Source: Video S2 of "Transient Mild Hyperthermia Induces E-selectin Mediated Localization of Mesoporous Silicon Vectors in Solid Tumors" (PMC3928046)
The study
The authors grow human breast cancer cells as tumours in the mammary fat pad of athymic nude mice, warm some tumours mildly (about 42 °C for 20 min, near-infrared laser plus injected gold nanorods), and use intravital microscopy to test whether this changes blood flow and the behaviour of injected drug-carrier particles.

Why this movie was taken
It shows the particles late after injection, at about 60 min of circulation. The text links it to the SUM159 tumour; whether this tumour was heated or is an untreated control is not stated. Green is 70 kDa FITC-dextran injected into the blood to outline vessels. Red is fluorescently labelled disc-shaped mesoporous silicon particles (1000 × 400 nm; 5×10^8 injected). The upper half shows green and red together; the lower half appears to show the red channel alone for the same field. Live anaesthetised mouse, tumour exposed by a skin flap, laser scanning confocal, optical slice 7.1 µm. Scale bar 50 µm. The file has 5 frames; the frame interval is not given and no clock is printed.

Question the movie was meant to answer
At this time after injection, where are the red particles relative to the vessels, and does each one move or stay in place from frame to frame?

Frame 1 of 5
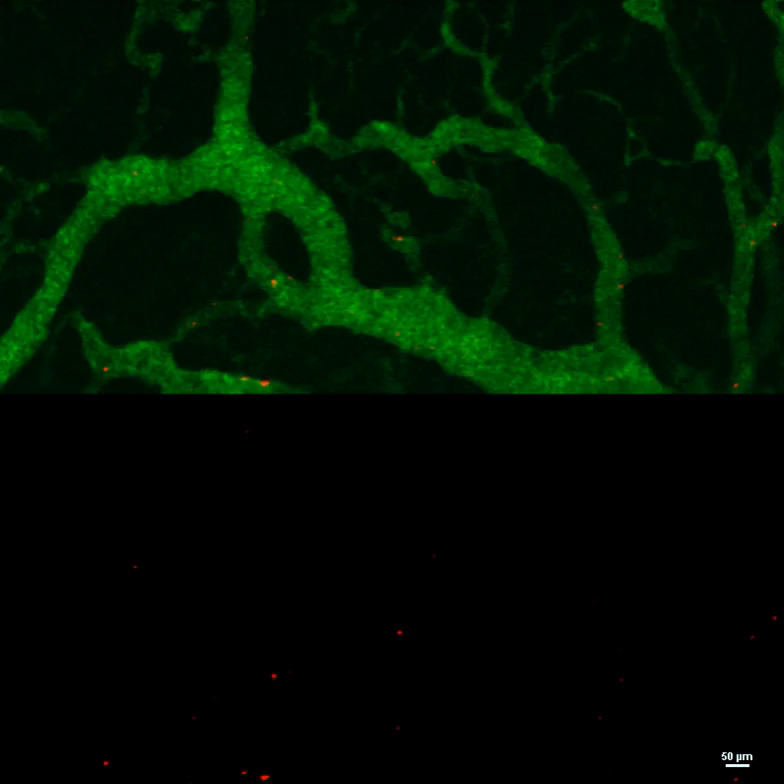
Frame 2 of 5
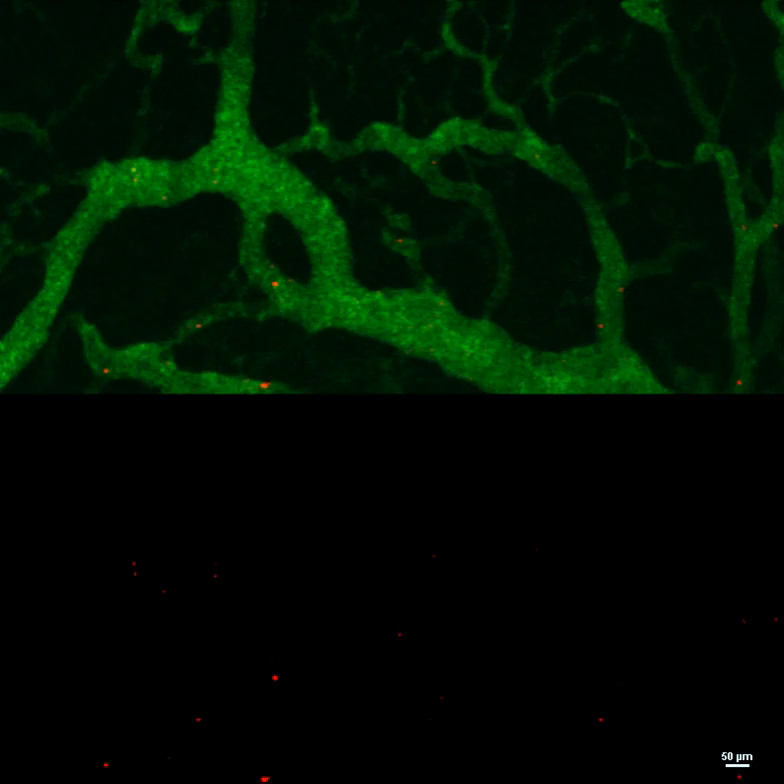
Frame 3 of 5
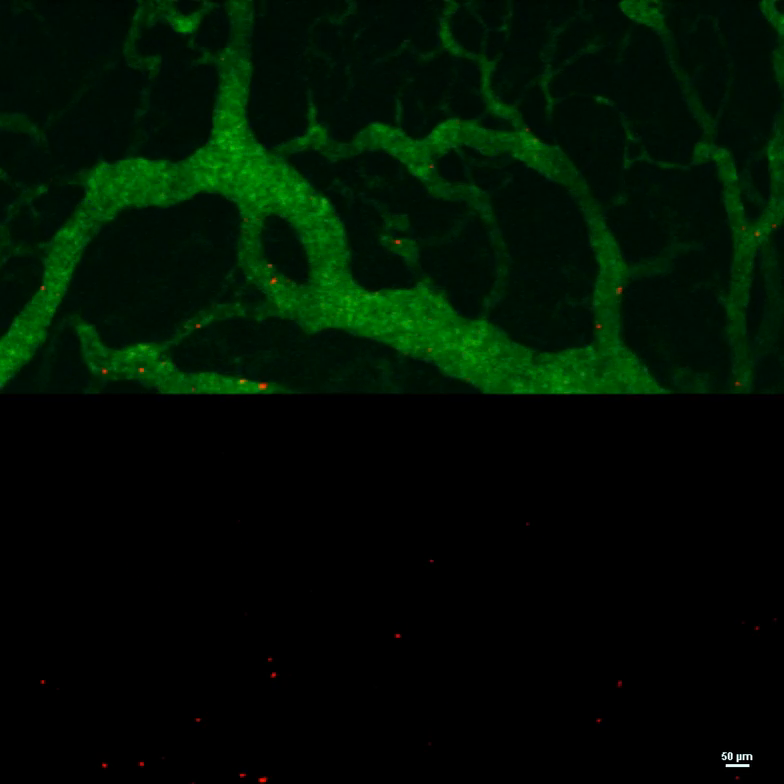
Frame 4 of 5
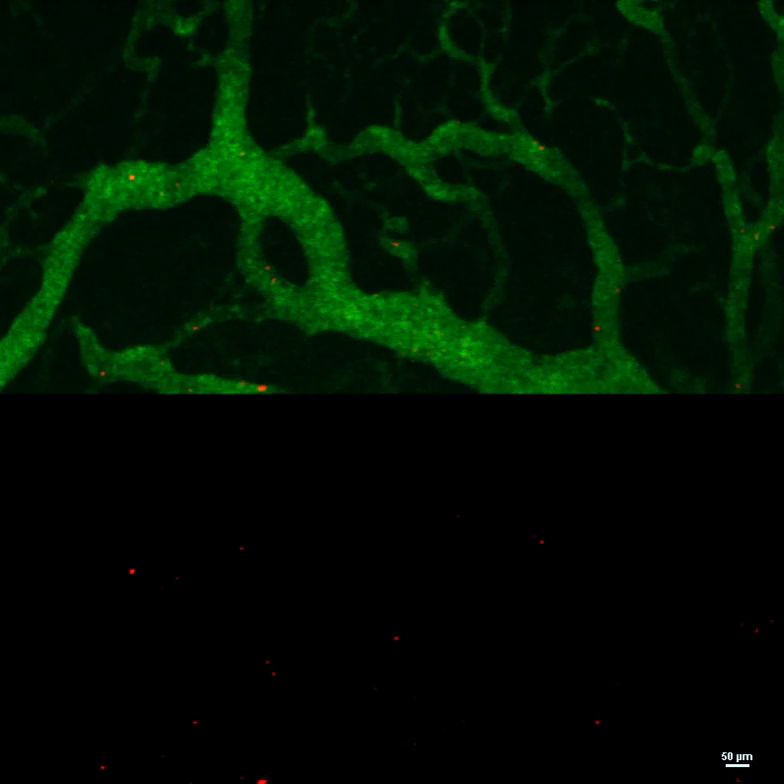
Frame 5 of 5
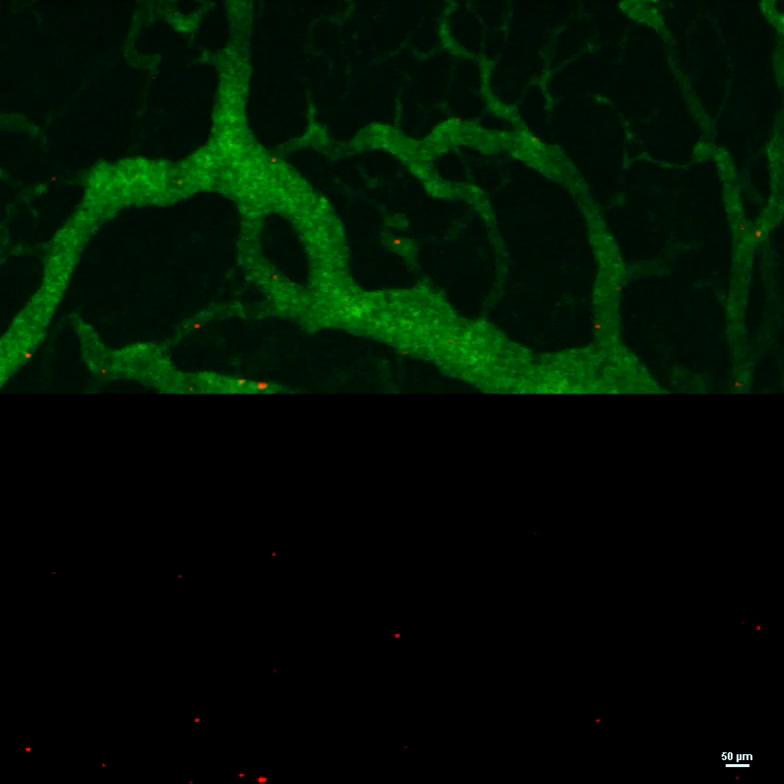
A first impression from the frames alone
One retained disc spot advances along its vessel while its neighbour stays put: creep, or carriage by a crawling leukocyte?. Seen: relative to the island and its vessel, the spot moves in one direction in frames 3, 4 and 5, about 15 µm in total by this movie's scale bar. It becomes lopsided and dims, while the fainter spot above it follows only tissue motion until it is lost in frame 5. Other retained spots go back and forth with the tissue. Established: monocytes and neutrophils can crawl along vessel walls at several to about ten µm per minute. Inference: if the interval were near the ~32 s of Video S1 (not stated for this file), the drift would fall in that range and be far below free flow. The disc could therefore be riding on or inside a crawling cell, rather than rolling under shear. A cluster fading member by member in depth remains a strong alternative.

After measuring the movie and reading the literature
One stuck drug particle spot shifts position
About an hour after injection, 1 of 7 particle spots that could be matched across four frames of a tumour-vessel movie shifted roughly 10 µm against the tissue, but the movie cannot show whether a crawling cell carried it, flow dragged it, or several fixed particles came into view in turn.

What would decide the cause cannot be tested here: the file gives no frame interval, depth series, cell label or flow direction. What follows concerns one spot.

An hour after injection the paper treats the remaining red spots as particles adhering to tumour vessel walls. Of 14 spots in frame 2, seven could be matched in frame 5 after alignment to the vessels. Six of seven moved 0.1-1.5 px; one, beside the tissue island, moved about 8 px. Its shift holds for several registration windows. The first reader's drift is there in the pixels, with corrections. This movie's scale bar disagrees with that of Video S1, the same field, and S1's fits the stated optics, so the distance is about 10 µm. The path runs mainly toward the island wall (7 px) rather than along it (3 px). The neighbour that 'stays put' does so only in frames 2-4, and a pair of spots elsewhere could be a second mover or two discs.

What moved it? Two fixed discs swapping brightness fail at frame 3. Three fixed discs, each lit in turn, fit that frame as well as one moving spot and are not rejected, although one moving spot fits better overall with fewer parameters. Retained spots flicker strongly, and the target's dimming in frame 4 is shared by three other spots, which favours the fixed-disc rival. Against it, frames 3 and 5 have nearly the same tissue position and four of six retained spots look similar in both, yet the target has moved and dimmed. Chance arrivals of circulating discs are unlikely.

If one object moved, its crosswise path suits a crawling cell better than axial drag, but flow at a junction may be complex. Crawling monocytes are known to carry beads along vessel walls, and leukocytes carry nanoparticles in mouse breast tumours. At S1's 32 s interval, only assumed here, the speed would be about 6 µm/min, below the published 9-17 µm/min.

Video S1 showed no such drift (0 of 1 comparable movie), with a search that recovered painted drifting spots. It covers only the first 16 minutes.

The paper does not report particle creep or leukocyte carriage. I put real movement of one object at about 62% and leukocyte carriage at about 35%. That would be a new setting for known behaviour. One spot says nothing about how many 'adherent' particles are mobile.

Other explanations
(a) Three or more fixed discs at different depths fading in turn, about 30%. FOR: three fixed sites fit nearly as well; retained spots flicker strongly (F absent in frame 2, dim in frame 4); two more discs lie within about 20 px; the target's dimming in frame 4 is shared by A, B and F (frame-4/frame-3 ratios 0.64, 0.64, 0.10), and A also dims in frame 5 (0.36). AGAINST: each site must be lit almost alone; frames 3 and 5 have nearly the same tissue offset and four of six retained spots have frame-5/frame-3 ratios of 0.83-1.37, yet the target differs in place and brightness.
(b) Passive creep, rolling or re-adhesion under shear, about 27% (one object moving). FOR: needs no cell. AGAINST: mostly off-axis, though flow at this junction may be complex and its direction was not measurable.
(c) Local wall deformation or tilt, about 5%. AGAINST: small windows around the spot give the same tissue shift.
(d) Unrelated circulating discs in sequence, about 2%. Random arrivals gave 0 chains in 20,000 runs; at ten times the local density P is 2e-4 for three links and 0.4% for two, and two is the fairer figure because the last step is only about 1.3 px.
(e) Codec or pixel rounding, under 1%: the red panel is in about 2-px blocks, the drift is about 8 px.

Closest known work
Nearest: PMC3898614 (passages opened). Same: micron-size particles attached to the vessel wall in a live mouse, then moved slowly; crawling Ly6C-low monocytes take up 0.2 and 2 µm beads and carry them (dextran cargo followed for over 25 min). Differs: kidney capillaries, labelled cells, latex beads, no tumour. Left as new: only the particle type and tumour setting, and only if carriage were shown, which it is not.
PMC10674452 (passages opened). Same: mouse breast tumour (4T1) intravital imaging; neutrophils and monocytes take up injected nanoparticles and transport them. Differs: PLGA and magnetic nanoparticles, labelled cells.
PMC5742122 (passages opened): review with patrolling speeds; no drug particles in the passages read.
PMC8485030 (not opened, search listing only): review of intravascular monocyte crawling.
No paper showing creep of single discoidal silicon particles turned up in 6 searches of titles and abstracts.

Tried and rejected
A first registration stalled at whole-pixel starts and was redone. A two-fixed-disc model failed at frame 3; a three-disc model did not fail. The S1 chain search first missed its painted control; with a slightly wider link radius and a lower threshold it recovered 12/12, and 7/12 at the stricter threshold when the spot dims. No red spot sits steadily at the target site in S1 by eye, so it probably arrived after about 16 min. S1 stationary spots (561,204) and (1142,181) map to within about 6 px of S2 spots at 399,242 and 774,226; three other S1 tracks checked or mapped (227,336; 1085,144; 427,275) landed about 17-20 px from the nearest S2 spot considered or had no clear partner, so long retention is suggested for 2 sites only. Flow direction could not be measured: 32 s frames in S1, other fields in S4/S5.

